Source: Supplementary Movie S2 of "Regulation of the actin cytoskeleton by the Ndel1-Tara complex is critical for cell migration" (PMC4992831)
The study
The authors study Ndel1, a coiled-coil protein known mainly for its work with microtubules, and Tara (TRIOBP-1), a protein that binds and bundles actin filaments. They raise or lower each protein in cultured human SH-SY5Y neuroblastoma cells and examine actin and cell movement.

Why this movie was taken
It is one of a set of live movies comparing conditions; in this one the cells overexpress Tara. F-actin is marked by RFP-UtrCH, the actin-binding calponin homology domain of utrophin fused to RFP, shown here in grey (brighter means more probe signal). Tara itself is not shown. Single panel, spinning disc confocal, one image every 10 s for 20 min (121 frames). No clock or scale bar is visible in the frames checked, and no scale is stated. In the paper, filopodia are thin (under 1 µm wide) UtrCH-positive protrusions extending at least 0.75 µm from the leading edge; each was followed from appearance to disappearance to measure lifetime.

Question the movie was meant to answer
How does peripheral F-actin behave over time in a cell with extra Tara, and what do its filopodia do?

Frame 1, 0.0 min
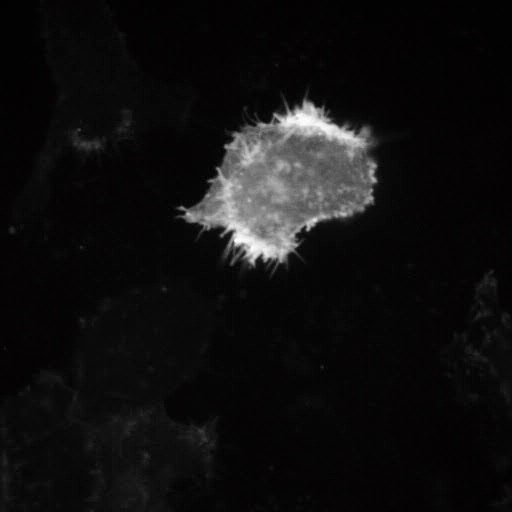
This neuroblastoma cell shapes its edge with actin: filaments grow by adding subunits mainly at barbed ends facing the membrane, while retrograde flow and disassembly remove them at the rear. Branched networks generally push out broad lamellipodia, and parallel bundles push out filopodia, whose lifetime depends on the balance between tip growth, bundle stability and retraction. This study treats Tara as an F-actin binder and bundler; a later review credits it with blocking filament depolymerisation but doubts that this isoform bundles (PMC7663296). Either action could plausibly stabilise peripheral filaments and prolong filopodia; the movie can test how the edge behaves, though Tara itself is unseen and this clip holds no control. UtrCH reports where F-actin is, not how fast it polymerises.

At the start, the cell concentrates F-actin in thick cortical bands on two roughly opposite sides, and most of its long, straight filopodia project from these. A tapered process ends in a small tuft of fine protrusions, whereas the edge on the far side from it carries only short, knobbly ones. With actin-rich zones on several sides, the cell has no single obvious leading edge. Spots and short ridges over the body are probably small dorsal protrusions or cortical actin patches. Neighbouring cells are faint, most likely because they express little probe, so their dimness says nothing about their actin content.

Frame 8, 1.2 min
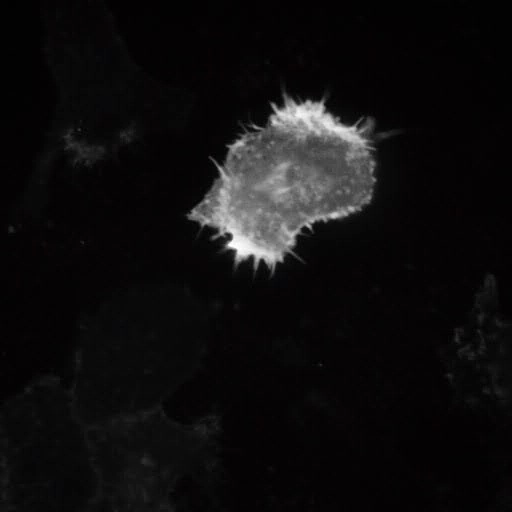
The cell is rebuilding its edge within tens of seconds while its body stays put, so the peripheral actin bands persist as zones even as individual filopodia turn over. On the near shoulder, just above the tapered process, a stub present at the start lengthens into a prominent spike between 0.5 and 0.8 min and is still there at 1.2 min, probably because tip assembly outpaces retrograde flow. On the far edge, another filopodium emerges by 0.2 min, is longest at 0.7 to 0.8 min and is gone by 1.0 min. It lived under a minute, so extra Tara does not make every filopodium long-lived.

The process shortens slightly and loses much of its terminal tuft, consistent with weak adhesion at its tip or contractile pull. Beside it, F-actin concentrates into a dense patch at the corner of the lower band, where the crowded spikes give way to fewer, more separate ones; new assembly or inward folding of existing filaments could both do this. Elongated F-actin streaks also emerge over the mid-body and persist, perhaps bundles or dorsal folds, though a focus shift could contribute.

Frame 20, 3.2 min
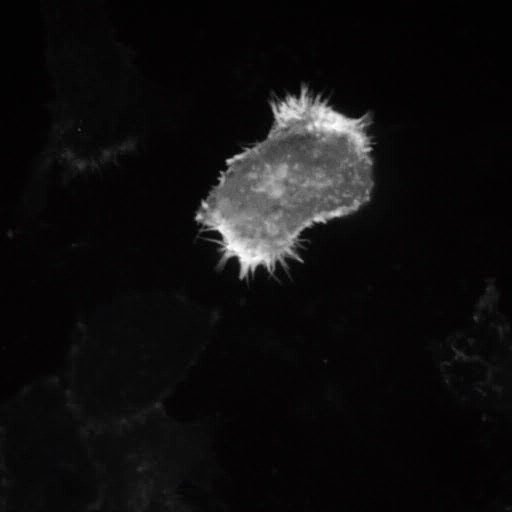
The cell is concentrating its protrusive activity at two opposite poles. The upper actin band pushes outward into a distinct lobe crowned with filopodia, and the edge beside it becomes concave; Arp2/3-branched actin probably advances the lobe while parallel bundles form its spikes. At the lower pole, the compact F-actin patch spreads out between about 2.5 and 3.2 min as long, thin filopodia splay from that corner. The area of dense F-actin there changes little over this time, which favours redistribution into spikes and a broader band over simple disassembly, although balanced loss and new growth would look the same.

The near-shoulder spike shortens from 1.5 min and is a stub by about 2.5 min, probably because retrograde flow overtakes tip assembly. From its first stub it lasted about two and a half minutes, while the poles kept their filopodia as a population. The tapered process becomes blunt as its tip draws back slightly and the body fills its base, suggesting retraction combined with local spreading. The mid-body streaks condense into a patch, so they were not fixed bundles.

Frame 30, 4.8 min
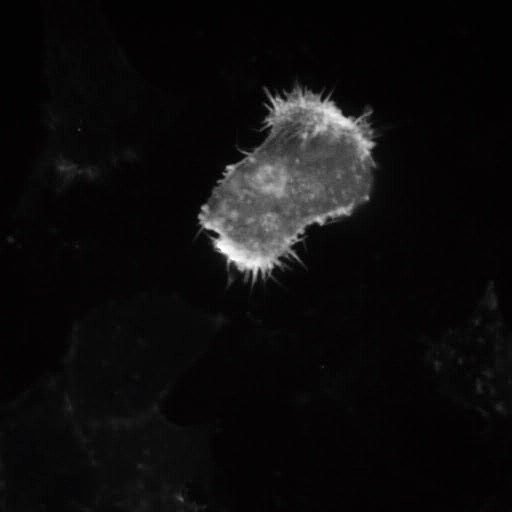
The cell keeps both protrusive poles but changes how each is built. At the lower pole, the filopodia splayed from the corner shorten by about 3.7 min, and a dense, smooth-edged F-actin band takes their place from 4.0 min, strongest near 4.5 min. This reverses the earlier change from patch to spikes, so this corner can switch between compact and spiky actin within minutes. Retracting bundles may be folding into the cortex, or new actin may be assembling in a ruffle. Filopodia persist along the neighbouring lower edge.

The upper lobe fans out more separate filopodia, and from 4.0 min fine F-actin streaks run inward from its base. They could be filopodial roots, or filaments aligned by retrograde flow and myosin tension. Thin filopodia also grow from the concave flank and, faintly, the far shoulder.

The mid-body patch opens into a ring, perhaps a dorsal ruffle. The cell as a whole has barely moved, so this remodelling is not yet producing net migration.

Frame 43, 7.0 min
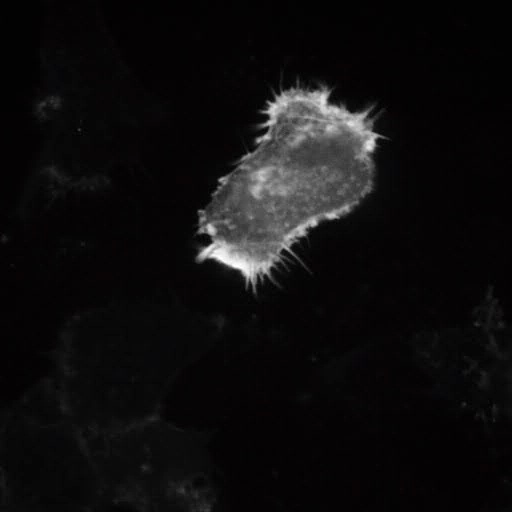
The cell is now drawing its peripheral actin into thicker structures at both poles. At the lower pole, the corner of the dense band pushes out a stout projection from about 5.5 min; it is a bright spike by 6.0 min and a blunt, folded flap by 7.0 min. The short filopodia beside it disappear as the band's edge smooths. The flap is probably a ruffle or merged filopodia, so it may not count as a filopodium. Around the corner, long, thin filopodia appear to persist from 6.0 to 7.0 min, so neighbouring stretches of edge behave differently.

At the upper pole, a thin F-actin arc spans the lobe just behind its crown from about 5.5 to 6.2 min. The edge between the lobe and the far shoulder then sinks into a notch by 6.5 to 6.8 min, while that shoulder sends out long filopodia. The inward streaks give way to a mesh, and at 7.0 min a second arc lies deeper in the lobe. In other cells, laterally moving filopodia gather myosin II, merge and become such arcs, which are then carried rearward (PMC2910478). Here an arc comes before the notch, so tension along it could help pull that edge in, but no myosin is seen.

The mid-body ring breaks into an irregular patch, and the cell body still hardly moves.

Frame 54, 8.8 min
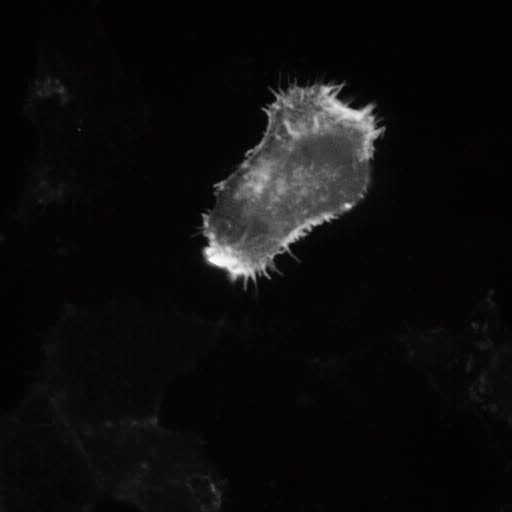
The cell is pulling in protrusions at its lower pole while broadening the front at its upper pole. The stout flap folds back into the lower corner by about 7.7 min, and F-actin there becomes a compact, very dense patch that persists to 8.8 min. Its dense area is smallest near 7.7 min and grows again by 8.7 min, so folding of the flap alone does not explain it; new assembly or further packing probably contributes. Around the corner, the long filopodia shorten, while fine new ones emerge near the blunted process.

At the upper pole, the notch becomes shallower as the edge between lobe and shoulder gains a thick F-actin band. The arc breaks up into a honeycomb-like mesh by about 7.7 min, a fainter segment returns nearer the crown at 8.2 to 8.5 min, and short streaks appear near the lobe's base. The edge thus fills in while arcs come and go, which gives only weak support to the idea that an arc held it back.

A long shoulder filopodium, probably the same one throughout, swings as it persists, kinks near its tip by 8.7 min and has folded back by 8.8 min. Filopodia on the concave flank bend and then largely withdraw. Both suggest weak tip attachment.

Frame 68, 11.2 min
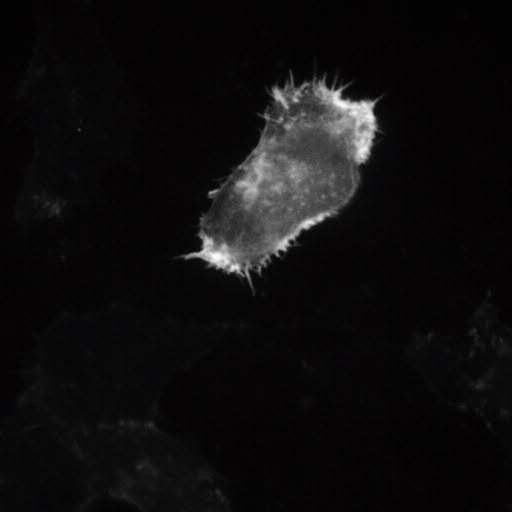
The cell begins to shift its dense F-actin from the lower pole to the upper shoulder. At the lower corner, the patch loosens from about 9.2 min, spikes leave it at 9.3 min, and by 9.7 to 10.0 min they have become one tapered protrusion, still extended at 11.2 min. Its broad base suggests several bundles converging; Tara could help hold them together, but it is unseen here. A second filopodium lengthens nearby, whereas most along the neighbouring lower edge shrink to stubs. The area of dense F-actin at this corner falls by more than half by 11.0 min, so this time the patch is truly being lost, not only recast as spikes.

At the shoulder, dense F-actin grows by about half as a band thickens along the edge; released monomers may feed it, but assembly there could be independent. The spiky edge briefly becomes a smooth, rounded flap around 10.8 min, probably a ruffle, and bears short spikes again by 11.2 min. One long corner filopodium appears to survive beside it from 9.7 min. Below the shoulder, the far edge draws inward: its lower corner loses a bright spot and rounds off, and thin parallel F-actin lines run along it from about 9.7 min, perhaps contractile bundles. This is local retraction, not clear migration.

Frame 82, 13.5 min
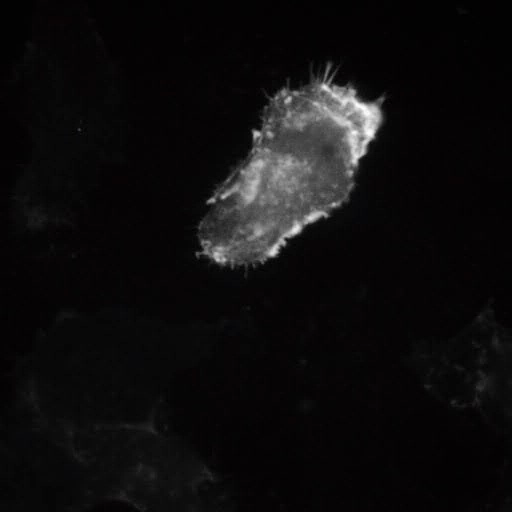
The cell dismantles its actin-rich lower pole while its upper pole builds a broader front. At the lower corner, the tapered protrusion splits into separate filopodia by 11.5 min, supporting the idea that several bundles had converged. One stays long but bends from about 12.0 min, is clearly kinked by 12.3 to 12.7 min, then shortens to a stub by 13.5 min. The kink suggests a bundle buckling or bending as its base is pulled in. If it belonged to the protrusion formed by 9.7 min, it lasted nearly four minutes. The corner's dense F-actin is almost gone by 13.5 min, and the end of the pole draws in at the same time, so loss of peripheral filaments and local retraction go together.

At the upper pole, the ruffling shoulder merges with the lobe into one wide, advancing band. From 12.7 min a thin F-actin arc sharpens behind it, roughly parallel to the edge, as expected if retrograde flow and myosin gather filaments. The edge keeps its width as the arc strengthens, so an arc need not produce a notch. The dim oval zone behind this front, with a darker spot inside from about 12 min, is probably the nucleus. On the concave flank, a short blunt protrusion brightens, then gives way to a streak along the edge, probably by folding back.

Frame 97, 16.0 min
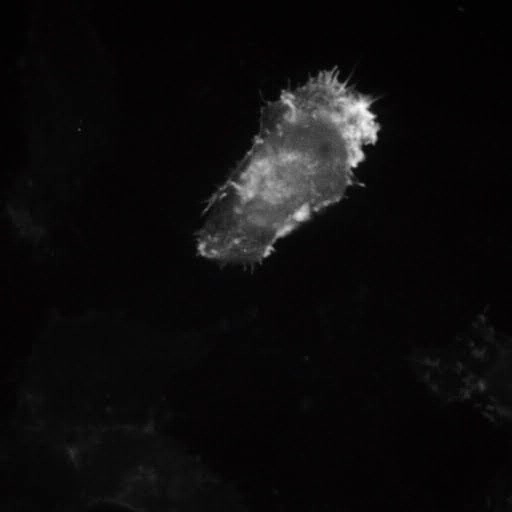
The cell is breaking its broad upper front into a ruffled, irregular edge, while the far edge and lower flank continue to draw in and narrow the body. The arc behind the front shortens to a segment that is still visible at about 15.2 min and is lost in patchy F-actin by 16.0 min. The shoulder's smooth band sharpens briefly into a point at 14.3 min, then becomes a lumpy, scalloped mass by 16.0 min, probably from uneven Arp2/3-driven assembly and edge folding. The point forms while the arc is still there, so losing the arc cannot be what first made the front uneven.

Crown filopodia bend and hook from 14.0 min, then become shorter and more closely spaced, as if loosely attached bundles were being drawn back into the mesh at their base. The shoulder corner keeps a spike, but it splits into two around 14.2 min, so the site is more lasting than any one bundle. Below the shoulder, a filopodium present at 15.0 to 15.2 min has shrunk to a nub by 15.3 min.

The neighbouring lower band condenses into a compact patch as the flank retreats, consistent with cortical contraction. Nearby, a small ring-like fold, probably a dorsal ruffle, forms by 14.3 min and is gone by 16.0 min.

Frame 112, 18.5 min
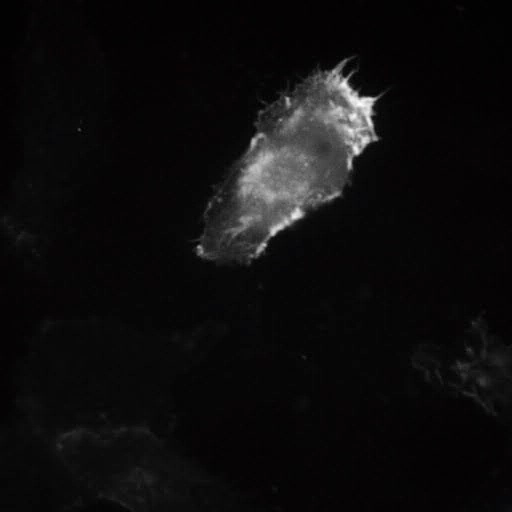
The cell is consolidating its ruffled upper front into fewer, stronger spikes while its lower pole loses them. The crown's crowded short filopodia give way from about 16.8 min to a small group of long, tapered, curved ones near the shoulder, still extended at 18.5 min. Tip growth and lateral joining of neighbouring bundles could both produce this; Tara could help crosslink them, but it is unseen.

The shoulder's lumpy F-actin packs into a dense mass by 17.3 min, then opens into a streaked mesh with pointed corners and straight or concave edges between them by 18.0 to 18.5 min, as its dense F-actin begins to decline. That shape suggests cortical tension pulling between corners held by adhesion or stiff bundles. The shoulder-corner spike almost vanishes at 16.2 min, is a pair at 16.5 to 16.7 min with one member sweeping aside, thins near 17.3 min, then broadens into a triangular point by 18.2 min. This site is probably renewing its bundles.

At the lower pole, end filopodia shrink and the long flank ones fade as the lower flank keeps drawing in. Inside, a short rod-like F-actin streak appears by 17.0 min, lengthens to about 17.7 min, then frays by 18.5 min, perhaps a transient bundle or dorsal fold.

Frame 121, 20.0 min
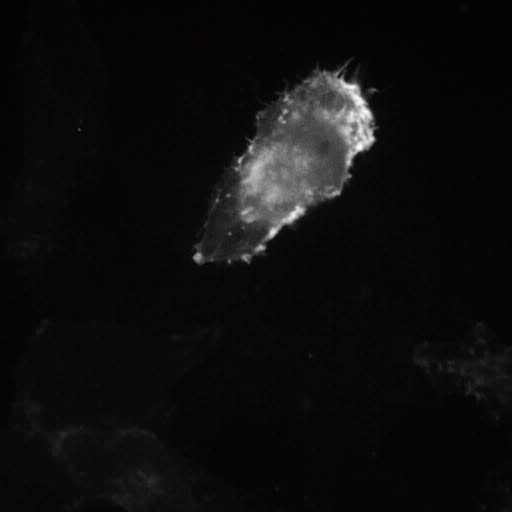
The cell ends the movie by filling its upper shoulder into a rounded, actin-rich front while F-actin thins inside its lower pole. The shoulder's pointed corners and concave edges give way to a convex, densely meshed margin by 19.5 to 20.0 min, so any adhesions or stiff bundles holding those corners were short-lived; branched assembly probably pushed out the edge between them. A spike at the lower shoulder is present at 19.2 to 19.3 min and gone by 19.5 min. The shoulder-corner filopodium all but disappears at 19.2 min; a long one, perhaps new, extends there by 19.5 to 19.7 min, hooks over and fades to a faint remnant. Crown filopodia persist as a group but become thinner.

At the lower pole, the rod-like streak disperses by about 19.0 min, so it was no stable bundle. The pole tapers toward a dense corner spot, perhaps an adhesion, that does not draw inward, so the tip of the tail is not being retracted even though the flanks beside it have been.

Over 20 minutes, the cell narrows by about a third at mid-body and its outline's centre shifts toward the upper front by under a tenth of its length. Active zones outlast most filopodia, whose lifetimes range from tens of seconds to minutes. Without a control, Tara's contribution remains unresolved here.

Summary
The cell shapes its edge by balancing actin assembly against retrograde flow, contraction and disassembly. Branched networks probably advance its broad fronts, while bundles form its filopodia. At 0.0 min F-actin is concentrated at two poles, and a tapered process extends to one side. By 4.8 min the process has been drawn in, and both poles carry a dense band with long filopodia. For about nine minutes the lower corner changes form without losing its dense F-actin: a patch spreads into filopodia by 3.2 min, a band returns by 4.0 to 4.7 min, and a flap folds into a patch by 8.8 min. Then the balance tips. Spikes emerge at 9.3 min, and the corner's dense F-actin falls to almost nothing by 13.5 min, while that at the upper shoulder rises from about 8 to 10 min and stays high until about 18 min. The upper pole is one wide front by 13.5 min, ruffles by 16.0 min and has a rounded margin by 20.0 min. The upper front advances by roughly 14% of the starting cell length, the far edge and lower flank draw in by a similar distance, and the lower corner stays in place. The cell thus elongates, narrows and becomes polarised, reshaping more than it migrates.

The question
The movie answers this partly. In this Tara-overexpressing cell, peripheral F-actin stays concentrated in zones for minutes, but within them bands, spikes and ruffles interconvert over one to a few minutes, and one zone is eventually dismantled. Prominent filopodia are commonest at the start and again near 5 to 8 min and fall to roughly a third of that by 20.0 min, mostly near the shoulder. Their lifetimes vary widely: one far-edge filopodium lasted under a minute (0.2 to 0.8 min), the near-shoulder spike about two and a half (0.0 to 2.5 min), and a lower one nearly four (9.7 to 13.5 min). The upper-shoulder corner bears a spike for most of the last ten minutes, but it splits, nearly vanishes at 16.2 and 19.2 min and regrows, so it is not good evidence for one ten-minute filopodium. The paper's control clip also shows an elongated cell with ruffles and spikes at one end, a narrowing tail and a filopodium lasting over two minutes (14.7 to 17.0 min). With one cell per condition compared here and no Tara signal, none of this shows that Tara lengthens lifetime or raises number.

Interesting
First, the lower corner switches between patches and spikes at nearly constant dense F-actin until about 9 min, then loses it (3.2, 4.5, 8.8 and 13.5 min). Filaments may be recycled locally until disassembly wins. I am confident of the switching and the loss but unsure of the mechanism; photoactivatable actin, with Arp2/3 or formin inhibition, would test whether old filaments feed the spikes.

Second, lower-pole F-actin falls just after shoulder F-actin rises (about 8 to 13.5 min), as if two fronts competed for actin or for Rac activity. This may be spontaneous polarisation before migration, which the control cell can also show. I am confident of the shape change and less sure of its meaning, since the nucleus coming into view suggests a rising focal plane that could exaggerate dimming of the thin pole. Z-stacks, a membrane marker and Rac and RhoA sensors would help.

Third, at 20.0 min fine F-actin lines run toward a dense spot at the stationary lower corner. These could be tension-bearing filaments anchored at an adhesion. My confidence is low; paxillin imaging, laser cutting of the lines and myosin II inhibition would test it.

